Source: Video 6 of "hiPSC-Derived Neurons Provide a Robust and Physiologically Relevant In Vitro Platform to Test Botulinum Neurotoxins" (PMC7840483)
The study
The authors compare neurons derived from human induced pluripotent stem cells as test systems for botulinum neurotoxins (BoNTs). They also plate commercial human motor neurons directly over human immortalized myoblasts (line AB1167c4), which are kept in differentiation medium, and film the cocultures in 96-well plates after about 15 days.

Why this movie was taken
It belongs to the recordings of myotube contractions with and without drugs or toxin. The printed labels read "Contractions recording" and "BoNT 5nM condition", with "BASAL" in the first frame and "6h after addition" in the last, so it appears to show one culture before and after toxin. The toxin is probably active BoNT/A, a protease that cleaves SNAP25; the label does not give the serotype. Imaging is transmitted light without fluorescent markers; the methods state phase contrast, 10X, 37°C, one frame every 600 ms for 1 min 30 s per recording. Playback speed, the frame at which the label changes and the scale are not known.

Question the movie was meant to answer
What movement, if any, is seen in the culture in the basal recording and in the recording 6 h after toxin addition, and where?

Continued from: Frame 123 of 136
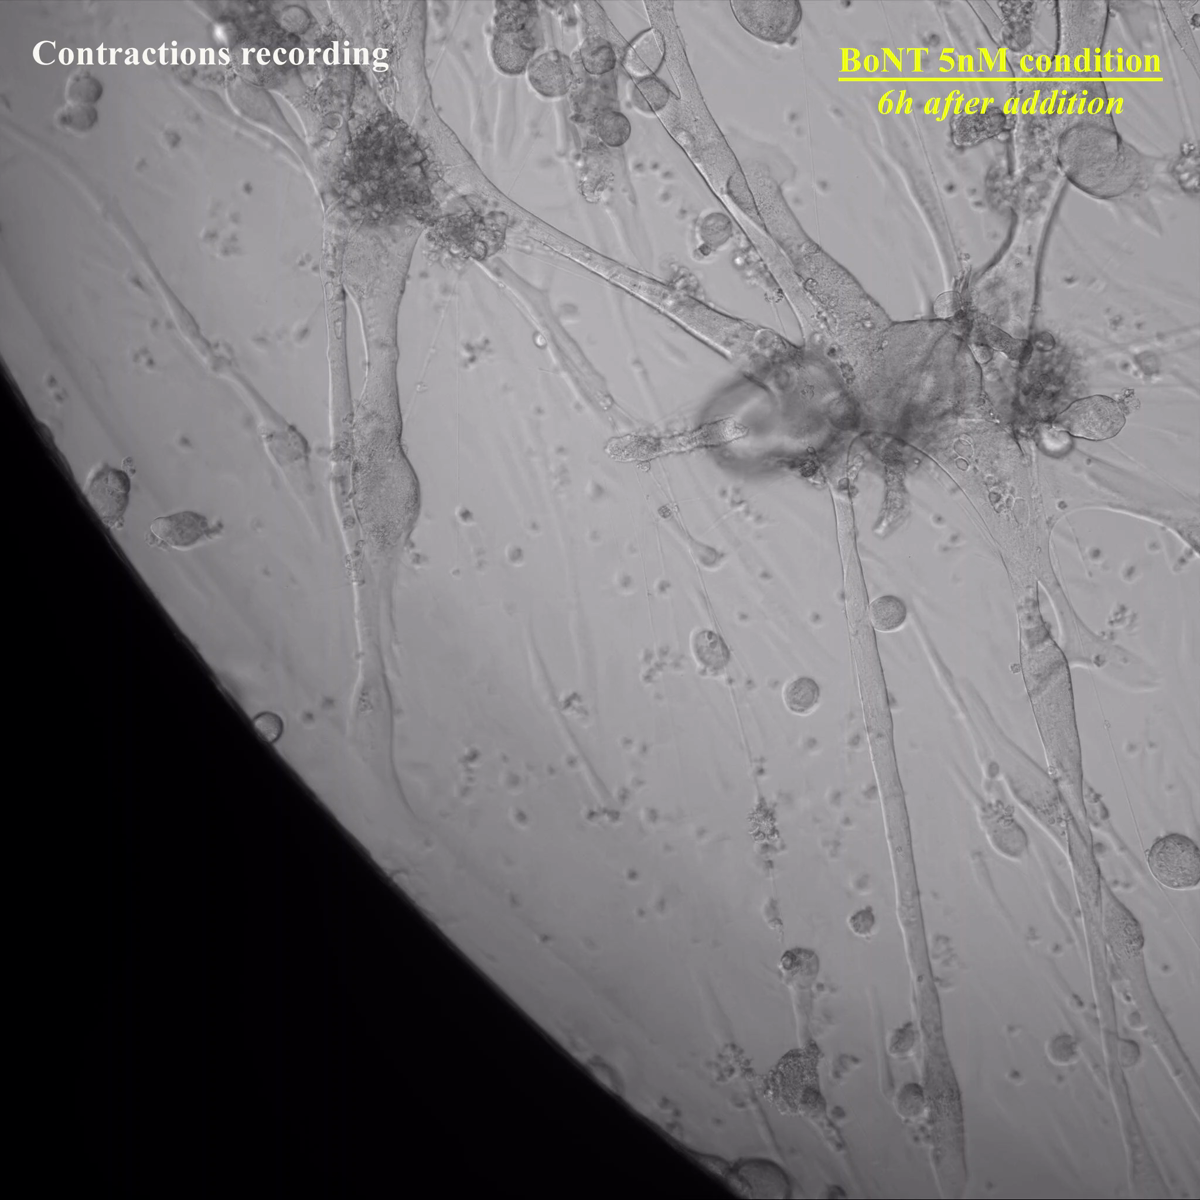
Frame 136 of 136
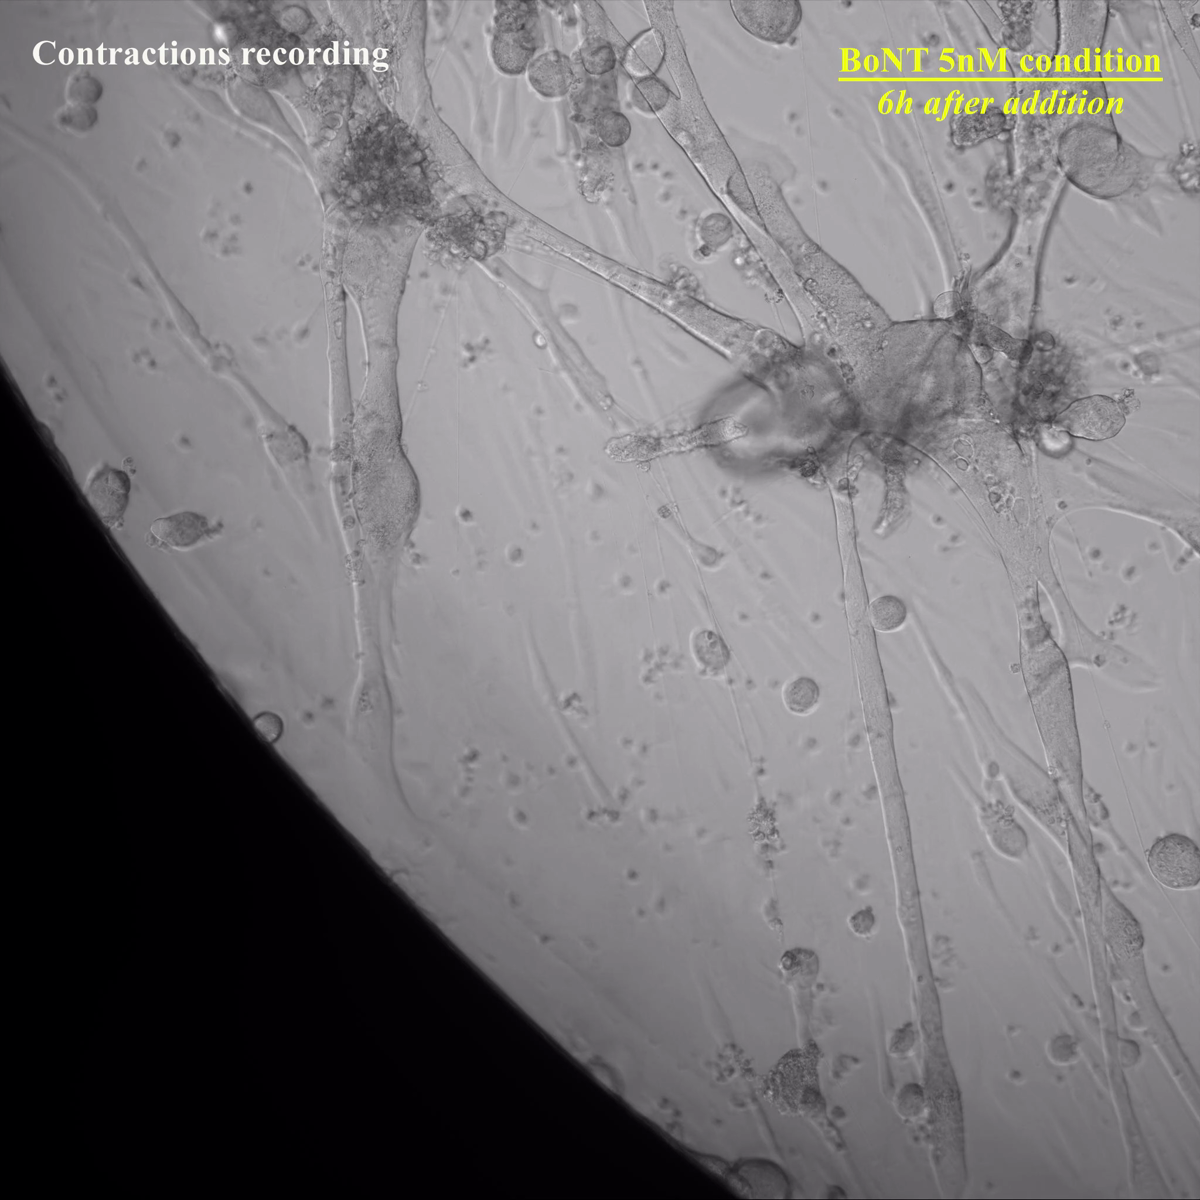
The far-side bundle gives its largest twitch at frame 125 and then stays quiet to the end, while the long myotube between the clumps shows only a barely detectable jerk near frame 135. The fibre reaching the well wall, the retracted myotube and the lobe do not contract.

Across the movie, the network between the clumps twitches repeatedly in the first half of the basal recording, pauses before toxin, and at 6 h gives only four faint jerks, while a bundle that was still before now twitches about as often as the lobe did. Activity at 6 h is reduced and relocated, not abolished. In the study's other cultures, untreated muscle still twitches after 6 h, muscle without neurons stays still, and tubocurarine removes local twitches, so nerve-driven contraction is likely here too. BoNT may have silenced some terminals before others, but one field with a spontaneous pause cannot prove it. In a similar coculture, BoNT/A reduced muscle calcium transients at 4 to 7 h, yet contractions had not fallen at 16 h (PMC8647380), so surviving twitches at 6 h are plausible. Each recording contributes only 65 to 71 frames, so counts are minimum values.

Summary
Human myotubes share this well with iPSC-derived motor neurons. Where a working contact exists, SNARE-driven acetylcholine release depolarises the myotube, and the calcium released inside it drives actomyosin shortening. BoNT/A, if that is the serotype, would cleave SNAP25 in the terminals and stop nerve-driven twitches while sparing the muscle. No axons or synapses can be identified here.

In the basal recording (frames 1–71, about 42 s if each frame is one 600 ms capture), the network between the swollen myotube's clump and the central clump twitched repeatedly until frame 37, then nearly stopped. During the unfilmed 6 h between frames 71 and 72, weakly held muscle cells retracted or broke up, and the lobe came to lie against the central clump, while thicker myotubes survived. At 6 h (frames 72–136, about 39 s on the same assumption), the original network gave only faint jerks, while a previously still bundle beyond the central clump twitched. The change fits partly silenced terminals, but a spontaneous shift in which cells fire is not excluded.

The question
Basal movement is a series of brief, reversible twitches. The lobe at the central clump, with the rod beneath it, is pulled toward the swollen myotube's clump at frames 1–2, 8, 12, 21, 23, 25, 30 and 37, and weakly at 16. The long myotube between the clumps moves with it. The largest pull lifts the rod by about 2% of its length. A bulb-ended cell near the other clump is also pulled separately, for example at frames 6, 26 and 32, and weakly until about frame 58. The swollen myotube by the well edge never contracts.

At 6 h, the long myotube gives four jerks (frames 75, 94, 114, 135), shrinking from about a third to a seventh of its largest basal shifts. The far-side bundle twitches clearly at frames 77, 88, 95, 109, 111, 121 and 125.

The movie shows contraction reduced in the original network and displaced elsewhere, not abolished. The study's untreated culture still twitched after 6 h, its myotubes alone did not move, and tubocurarine left no local twitch. These support nerve-driven contraction. The basal pause after frame 37 and the single field prevent a firm claim that toxin caused the change.

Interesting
First, a bundle with no detectable basal movement twitched after toxin, about as often as the lobe did before. Its terminals may have escaped toxin so far, or its input may simply have become active. The movement is certain, its cause unknown. Adding tubocurarine at 6 h would show whether acetylcholine drives it, and filming the bundle for hours with and without toxin would show whether it later falls silent.

Second, the long myotube's faint jerks at 6 h come at nearly even intervals of 19 to 21 frames and shrink, unlike the irregular basal twitches. One remaining rhythmic input, or a self-firing cell, could do this. Confidence is low with four small events; calcium imaging of neurons and muscle together would decide.

Third, thin or poorly attached muscle cells retracted or beaded over 6 h while thick ones persisted (frames 71 and 72). The untreated culture remodels too, so toxin is not required; resting tension exceeding adhesion, or cell death, may explain it. The change is certain, its cause is not. Continuous imaging with a viability dye, with and without blebbistatin, would test this.

